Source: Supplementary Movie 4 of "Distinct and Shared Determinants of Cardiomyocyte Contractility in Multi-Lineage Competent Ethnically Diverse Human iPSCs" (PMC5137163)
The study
The authors differentiate replicate human iPSC lines, reprogrammed from fibroblasts of several donors, into six cell types including cardiomyocytes. They compare the lines' cardiomyocytes, adjust the differentiation protocol for each line, and relate differences to gene expression and histone marks.

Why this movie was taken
It belongs to the test of the adjusted protocol for line F3.5.2, in which the GSK3 inhibitor CHIR99021 was reduced to 6 µM for 6 h. Cardiomyocytes derived in 2D culture were dissociated into single cells, loaded into a patterned PDMS microwell array and kept for about 5 days. The paper calls cell aggregates in the wells 3D clusters. Phase-contrast imaging, no fluorescent marker, single panel; the view shows one whole well and parts of its neighbours. Well diameter 200 µm. Played at 1X (real-time) speed; frame interval not stated and no clock printed.

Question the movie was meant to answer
How do F3.5.2-derived cells in a microwell behave in real time; is there any movement, and if so where and with what pattern?

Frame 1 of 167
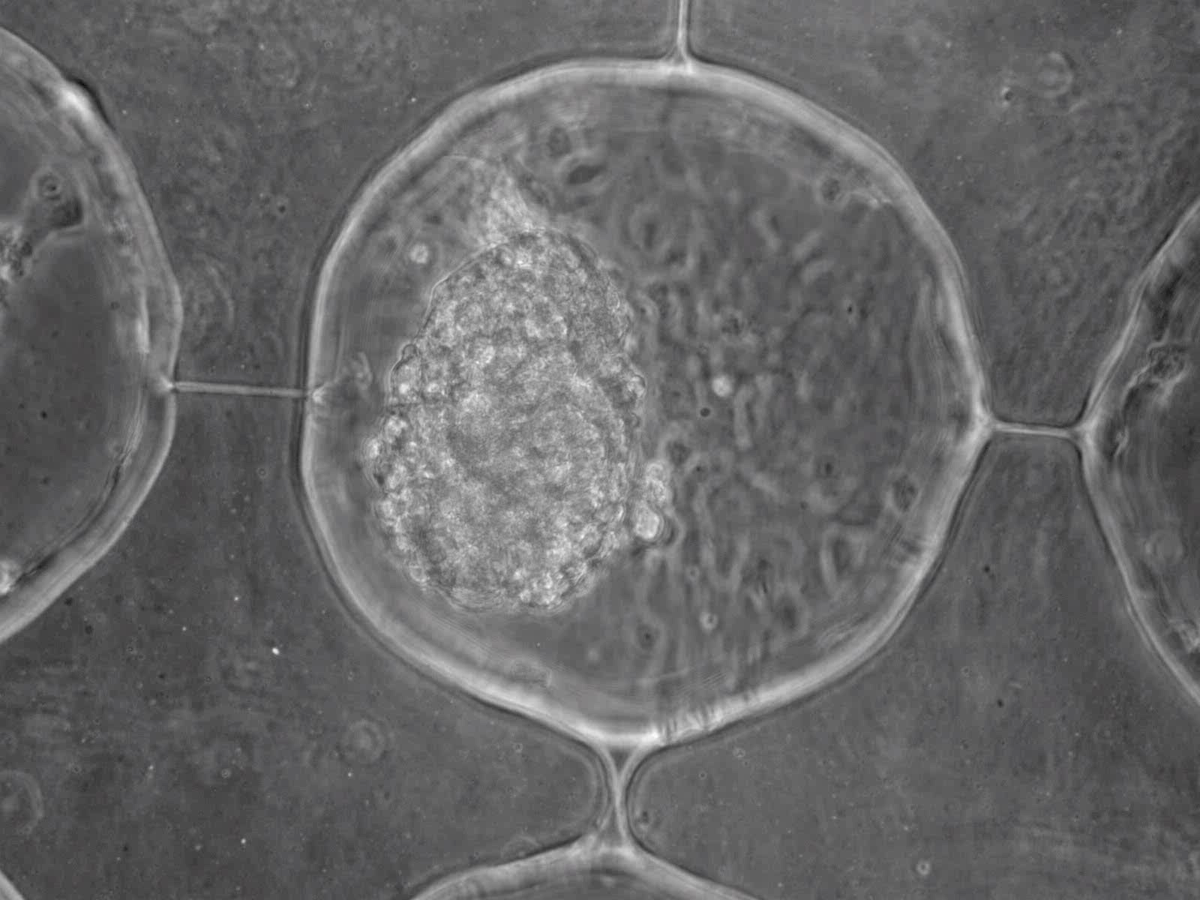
The dissociated F3.5.2 cells have reassembled during about five days in the well into one compact 3D cluster, roughly 80 by 115 µm judged against the 200 µm well. Its individual cell borders are largely lost in the thick, phase-scattering interior, while rounded cells still bulge from its margin, as expected when cells rebuild cadherin adhesions and pull together by actomyosin tension. A narrower strand of material runs from one end toward the well wall and may tether the cluster there; a few rounded cells cling to the opposite flank, loosely attached or perhaps dying.

If the adjusted CHIR99021 pulse, which activates Wnt signalling to start mesoderm formation, led on to working cardiomyocytes, these cells should beat without stimulation. In iPSC-derived cardiomyocytes generally, spontaneous depolarisation opens L-type calcium channels, calcium released from the sarcoplasmic reticulum engages the sarcomeres, and gap junctions spread the action potential so that neighbours shorten together. The movie therefore tests whether the cluster contracts, whether all of it takes part, and whether the rhythm is regular.

This single frame shows an intact, cohesive aggregate, but phase contrast cannot identify cardiomyocytes by appearance, and nothing yet tells whether the cluster is resting or mid-contraction. It serves as the reference shape for any displacement.

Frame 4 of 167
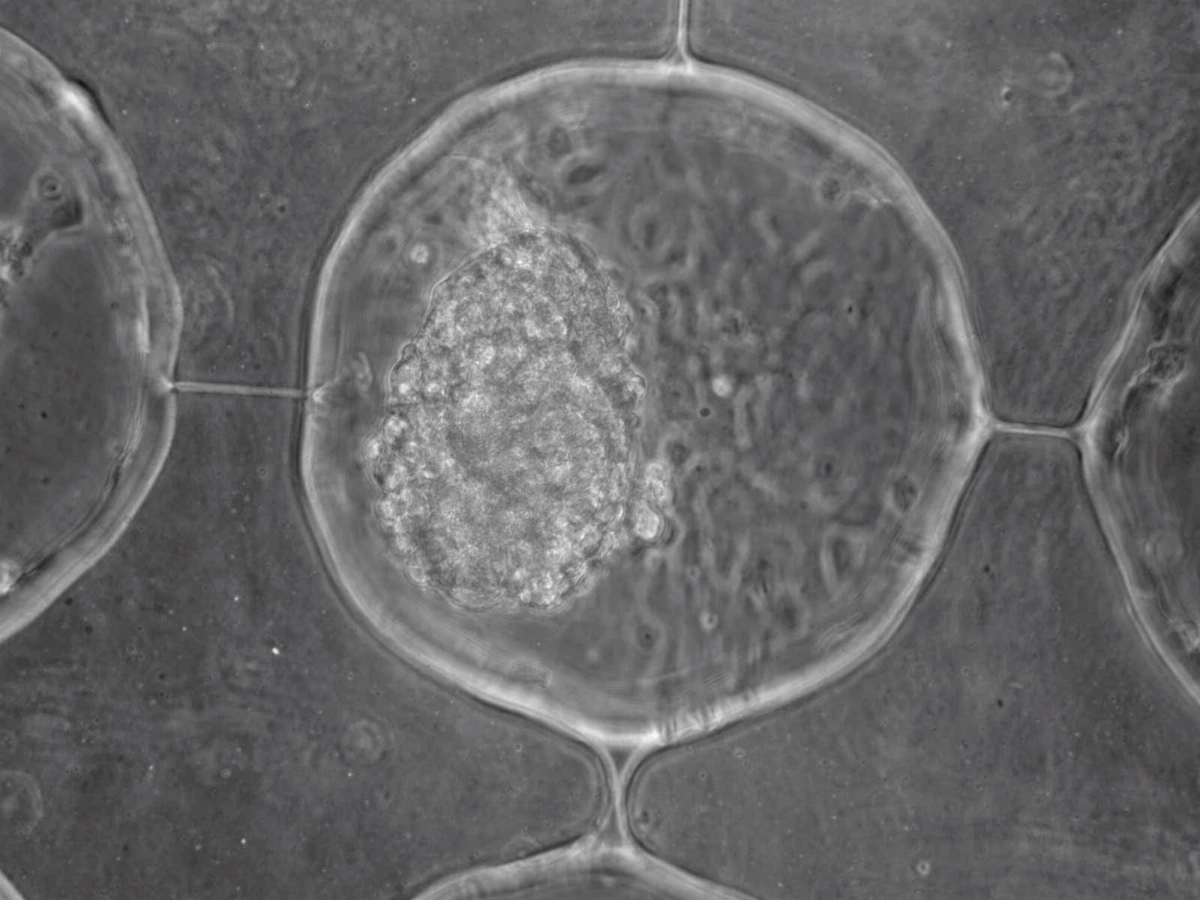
The cluster does not move visibly across these four frames: its outline, the strand toward the well wall and the rounded cells on its flank all keep the positions they had at the start. The only differences are faint brightness changes over the cell-free PDMS, so they are not cell activity.

At real-time playback the interval is probably only a fraction of a second, shorter than the pause between beats in many iPSC-derived cardiomyocyte cultures. The stillness therefore fits a diastolic pause, with calcium pumped back into the sarcoplasmic reticulum and pacemaking cells drifting toward threshold. It fits equally well a cluster that does not beat. A cluster caught shortening or relaxing should have shifted its margin, so the first frame probably shows the resting shape, although a brief hold at peak contraction cannot be excluded.

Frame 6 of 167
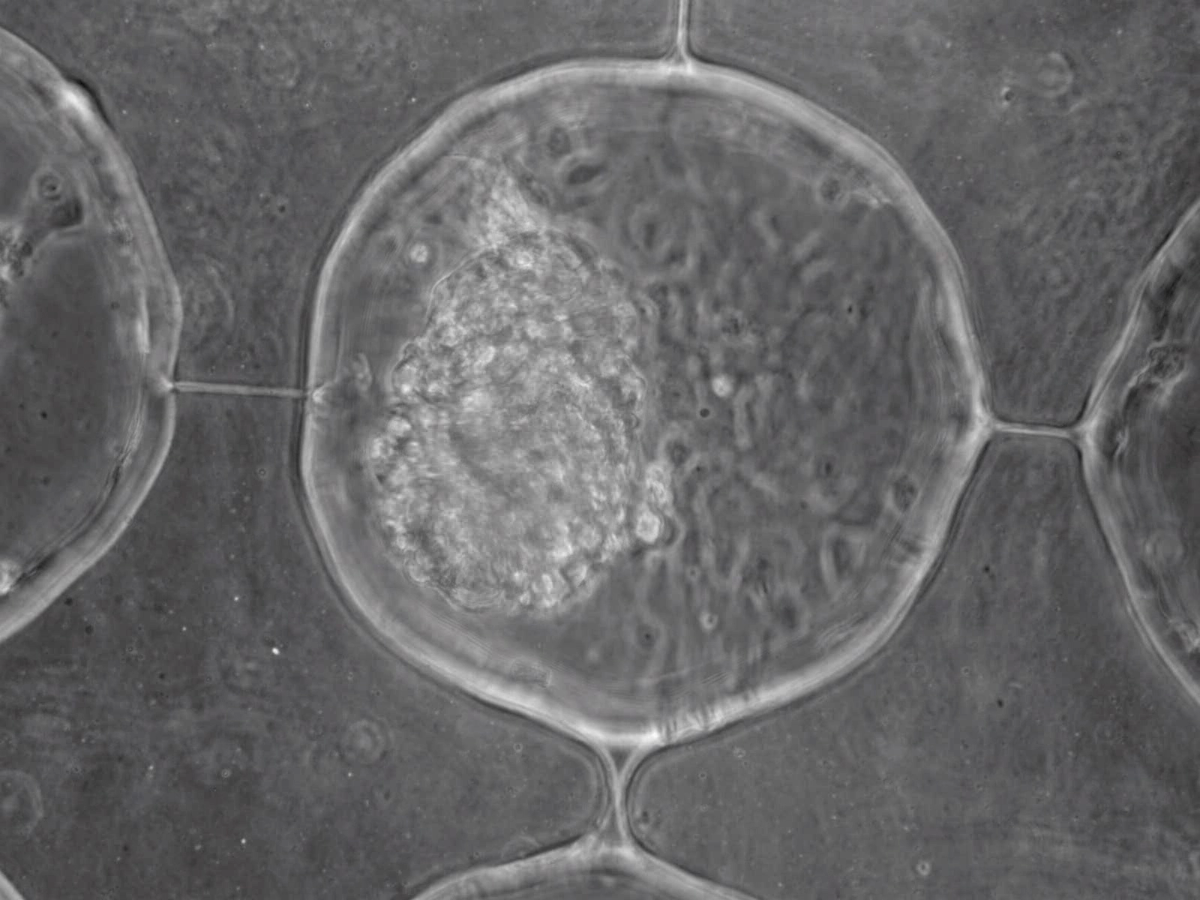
The cluster has begun to move, most likely the onset of a contraction. It was still through frame 5, but by frame 6 the granular interior and many surface cells are smeared into short streaks, while the PDMS wall and debris beside the cluster stay sharp, ruling out stage drift or refocusing. The cells moved during the exposure, so the motion is fast, as expected when an action potential triggers calcium release and sarcomeres start to shorten; creeping or cadherin-driven compaction would be far slower.

The smearing spans both ends and the centre within one frame, which suggests that much of the cluster is engaged, probably through gap-junction coupling, although passive cells may simply be dragged along. The outer margin has hardly shifted, and the rounded flank cells and the strand toward the wall remain nearly in place, so shortening is just starting or is mostly internal. This favours the earlier reading of stillness as a diastolic pause; relaxation and repetition must confirm a beat.

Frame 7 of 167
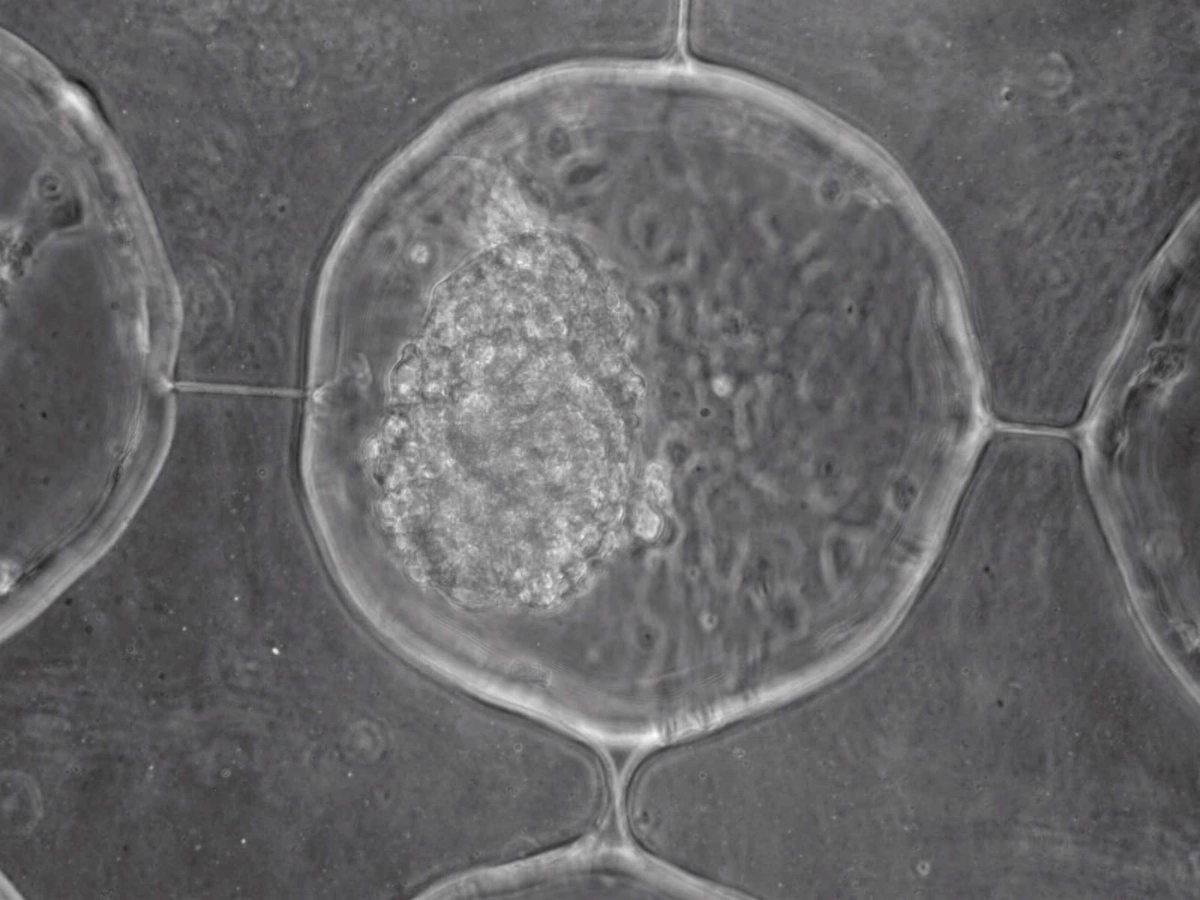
The cluster has already relaxed: by frame 7 the cells that were streaked in frame 6 are resolved as separate granules again, and the margin, interior and both ends lie within about 0.1 µm of where they were in frame 5. The slight softness left in the deep interior is not accompanied by any displacement, so no side of the cluster is still drawn in.

A fast movement that ends in the original arrangement is what a beat should do: once calcium is pumped back into the sarcoplasmic reticulum, crossbridges detach and the elastic tissue restores its shape. Slow rearrangement of adhesions would not undo itself this way. The return therefore strengthens the reading of frame 6 as a contraction that engaged much of the cluster. Peak shortening itself was not recorded. A whole contraction and relaxation within one frame would be very brief, so either the frame interval is long compared with the beat or images are missing between these two frames. One movement cannot show a rhythm.

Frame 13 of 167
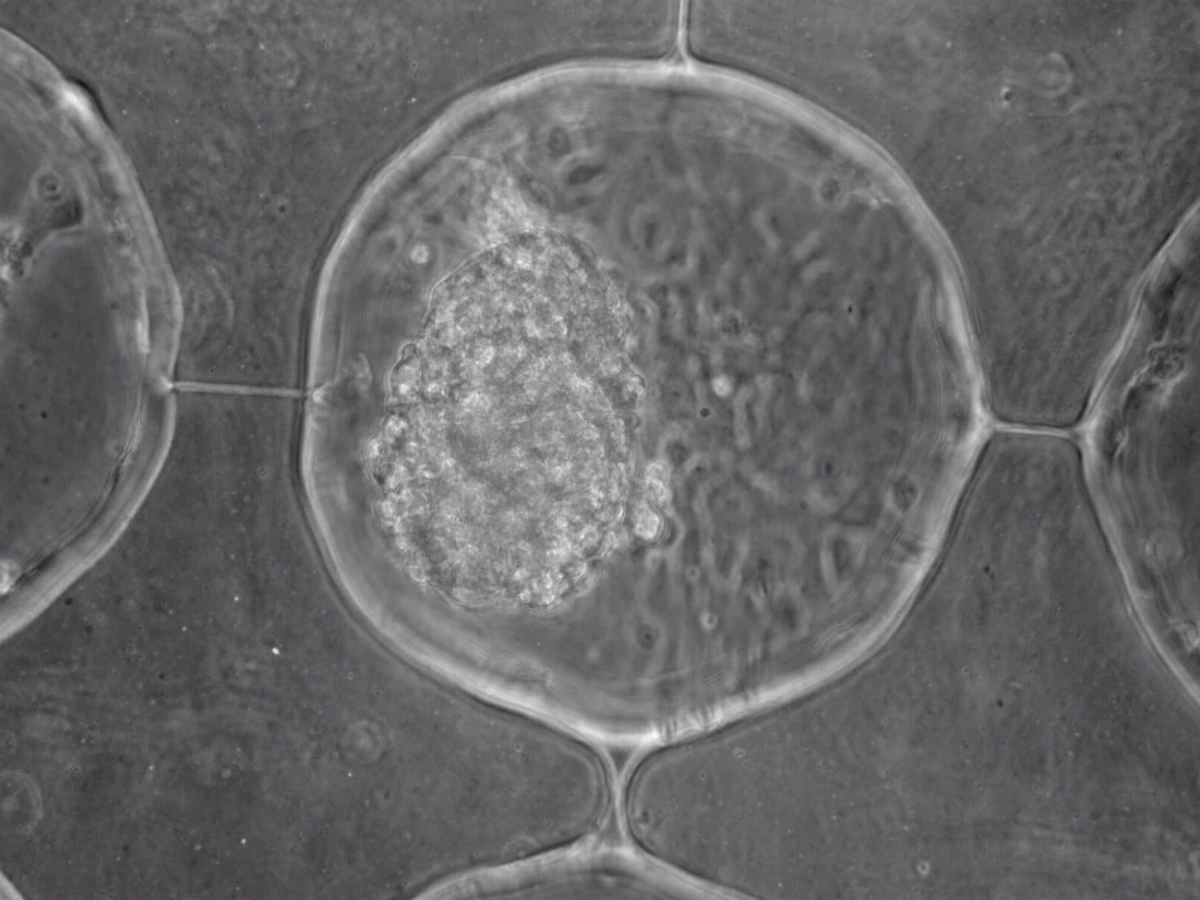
The cluster is at rest in frame 13, with its granular interior, surface cells, margin, flank cells and strand in the same arrangement as in frame 7. Recovery from the frame 6 contraction is therefore complete, as expected after calcium has returned to the sarcoplasmic reticulum and crossbridges have detached.

This stillness says nothing about how long the cells pause between beats, because the picture does not change from frame 7 to frame 12: one image is repeated rather than a quiet cluster being recorded anew. Part of the frame 6 beat, including its peak, could be hidden behind those repeats. In spontaneously beating iPSC-derived cardiomyocytes generally, pacemaking cells depolarise slowly through such a pause, but here neither the pause nor the duration of the contraction can be measured. A second movement in the same region, reversing in the same way, would establish that the cluster beats repeatedly.

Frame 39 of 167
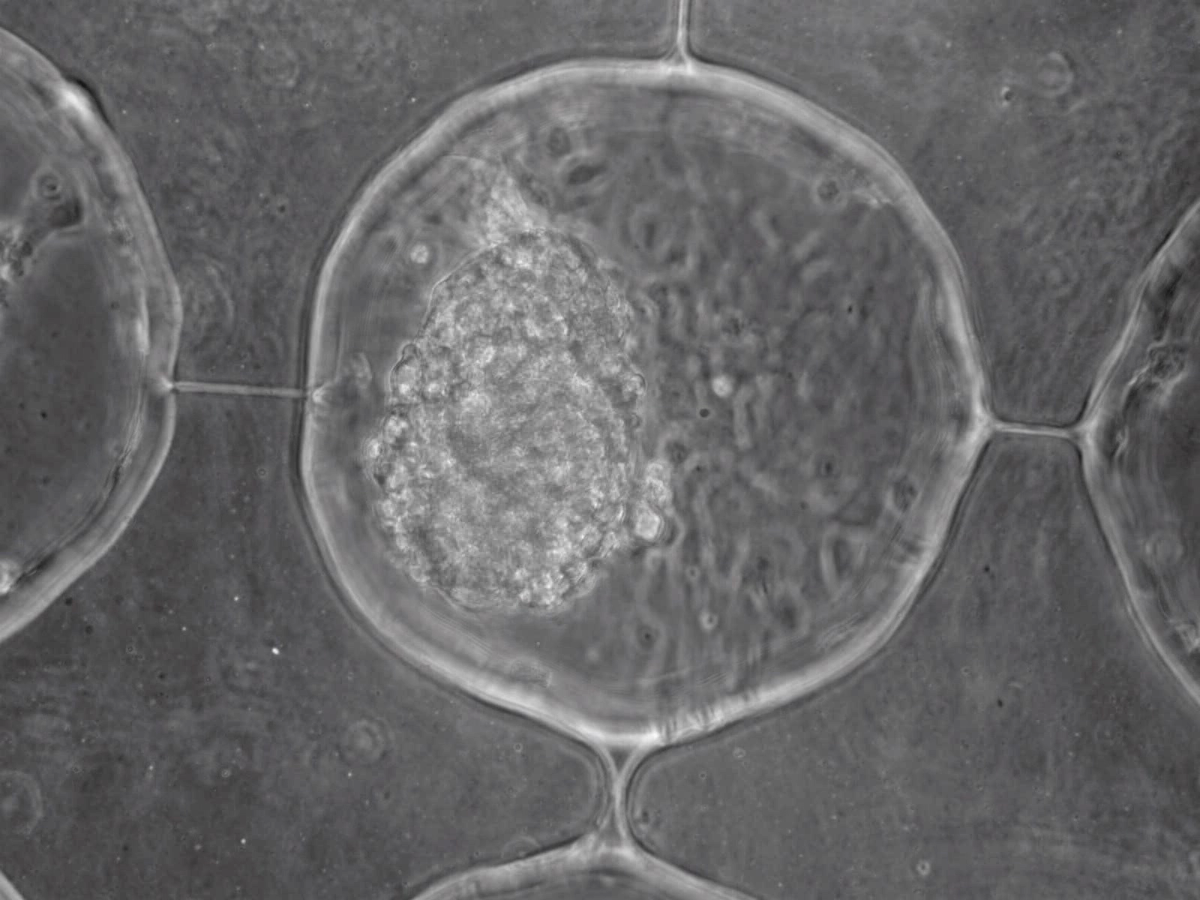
The cluster has contracted twice more and returned to rest, so frame 6 was one of a series of spontaneous beats. In frames 26–28 the cells are sharply resolved but displaced: the flank facing the nearer well wall is drawn inward by about 2 µm, and the interior and narrower end shift the same way by about 1 µm. By 29 they are nearly back. A second contraction smears the cells in 33–36, where one exposure is repeated, shows the same displaced arrangement in 37–38, and is nearly over by 39. The first goes from rest to almost full displacement within one frame.

Such an abrupt rise fits calcium released together across many gap-junction-coupled cardiomyocytes, although passive cells are probably carried along. The strand moves only a few tenths of a micrometre, while the loose flank cells are dragged about 1 µm. Both beats restore the original form, as expected from calcium reuptake and elastic recoil. The returns to rest at 29 and 39 are ten frames apart. The cells also look still from 15 to 21, but there too a single image is repeated, so a beat could be hidden. Spontaneous beating supports functional cardiomyocytes in this F3.5.2 cluster; two intervals are too few to judge regularity.

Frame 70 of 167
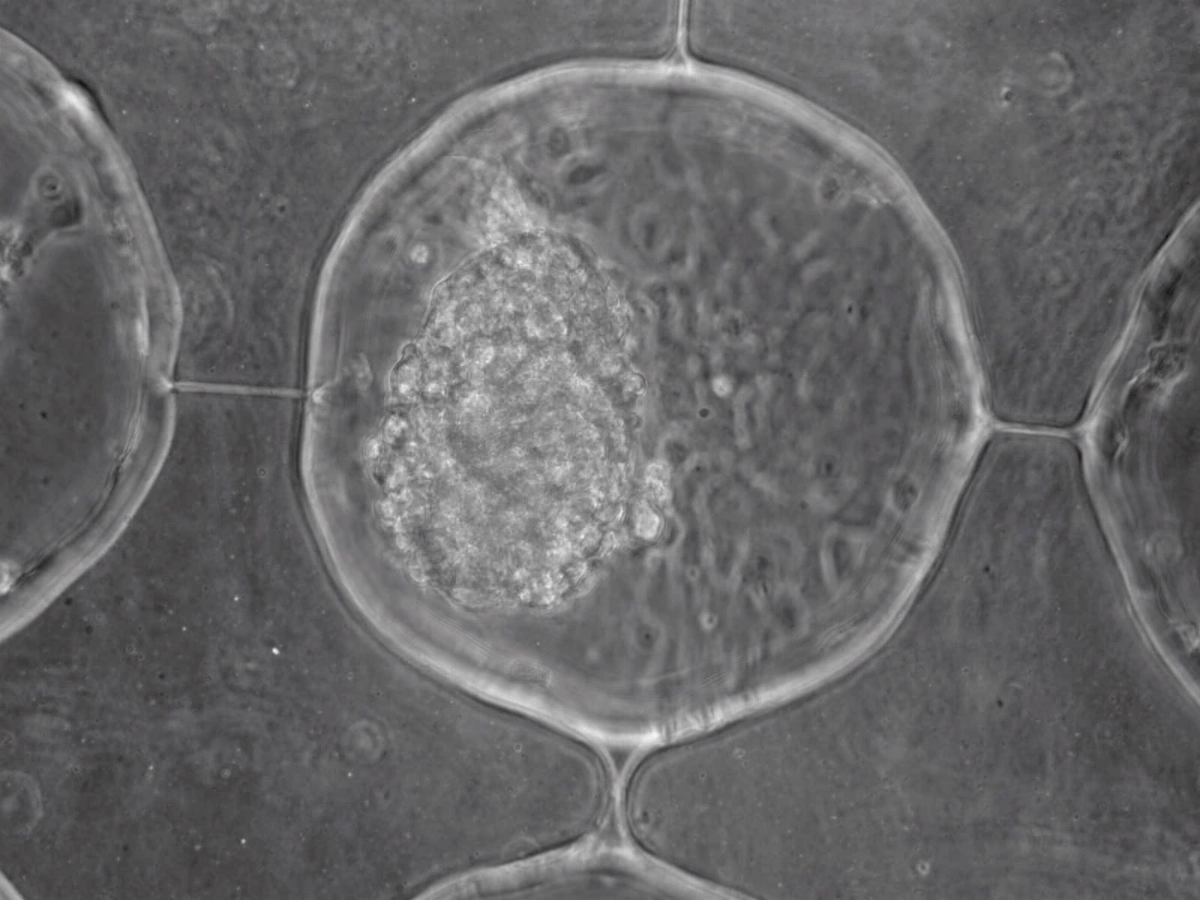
The cluster keeps beating without lasting change: three more contractions have passed, in frames 46–49, 56–60 and 67–69, and by frame 70 the cells are again within about 0.1 µm of their resting places. In 46–49 and 67–69 the wall-facing flank is carried inward by about 1.5–2 µm, the interior and narrower end by about 1 µm, and the broad end bulges outward by about 1 µm. For the middle beat only a smear at 56 and a half-relaxed form, repeated to 60, were recorded, so its smaller displacement does not show a weaker contraction.

The margin moves as much as the interior, so this is a whole-body deformation and shift toward the open well, probably because cardiomyocytes shorten together in tissue that the strand holds at one end. The movement reverses in a few frames, most of it at once and the rest over a slower tail from 50 to 53, which fits calcium reuptake followed by viscoelastic recoil in cell junctions and matrix. The cluster returns to rest at 50, 61 and 70, that is 9–11 frames apart, so spontaneous pacemaking already looks fairly regular.

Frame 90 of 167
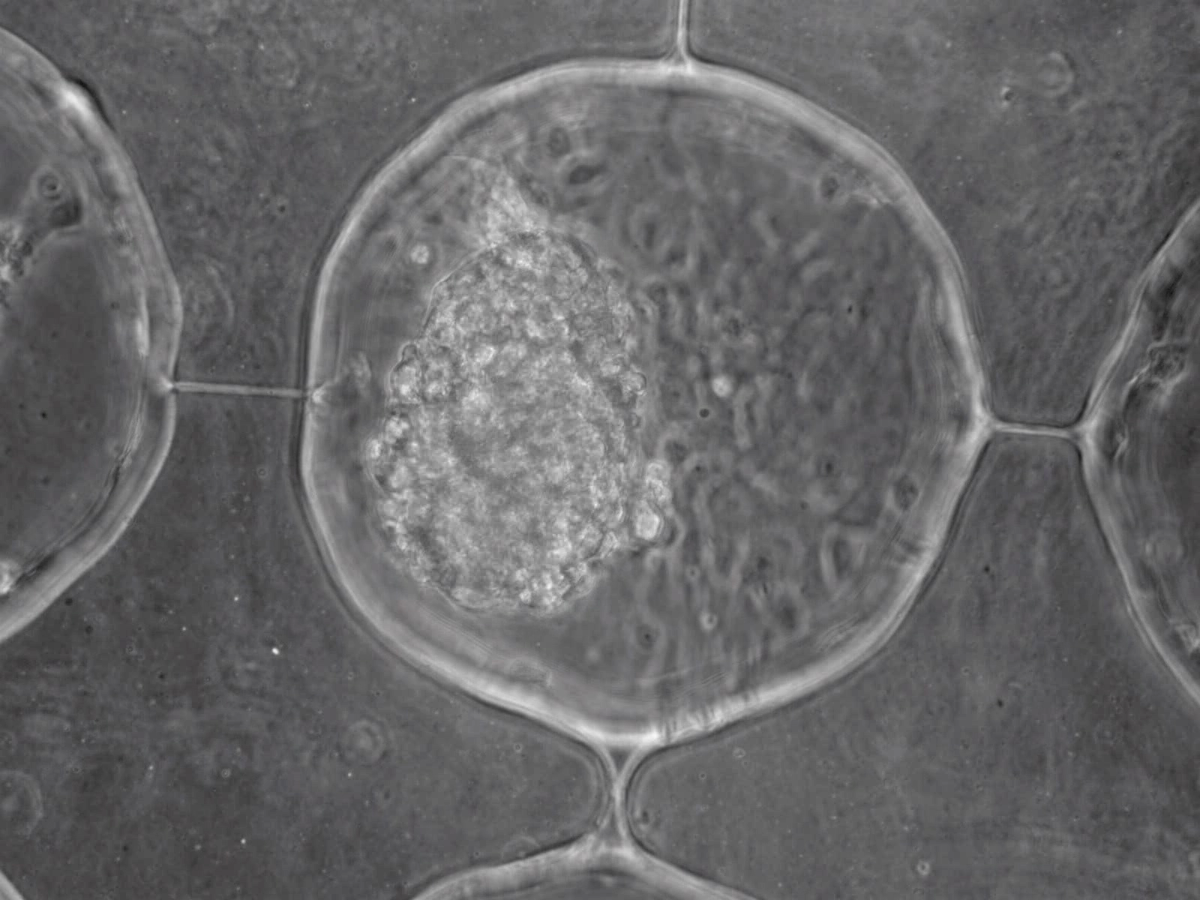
The cluster has contracted twice more, in frames 76–79 and 86–90, and the second beat shows its time course. The cells are at rest in 85, smear together in 86 as they shorten, and are sharply resolved at full displacement in 87, which is peak shortening. In 88–89 they have gone part of the way back, in 90 about a quarter of the displacement remains, so the cluster at frame 90 is still relaxing.

Rise within one or two frames and return over several is expected when calcium is released quickly but removed more slowly by the sarcoplasmic reticulum, with elastic recoil completing the return. Both ends and the centre smear in the same frame and no spreading front is resolved, so excitation probably crosses the cluster within about one frame, as gap-junction coupling would allow. The beats start at 76 and 86, ten frames apart, in line with the spacing of the previous returns to rest, so the pacemaking cells are holding their rhythm. The wall-facing flank is again the part that moves most, and the strand the least; nothing is remodelled or pulled free.

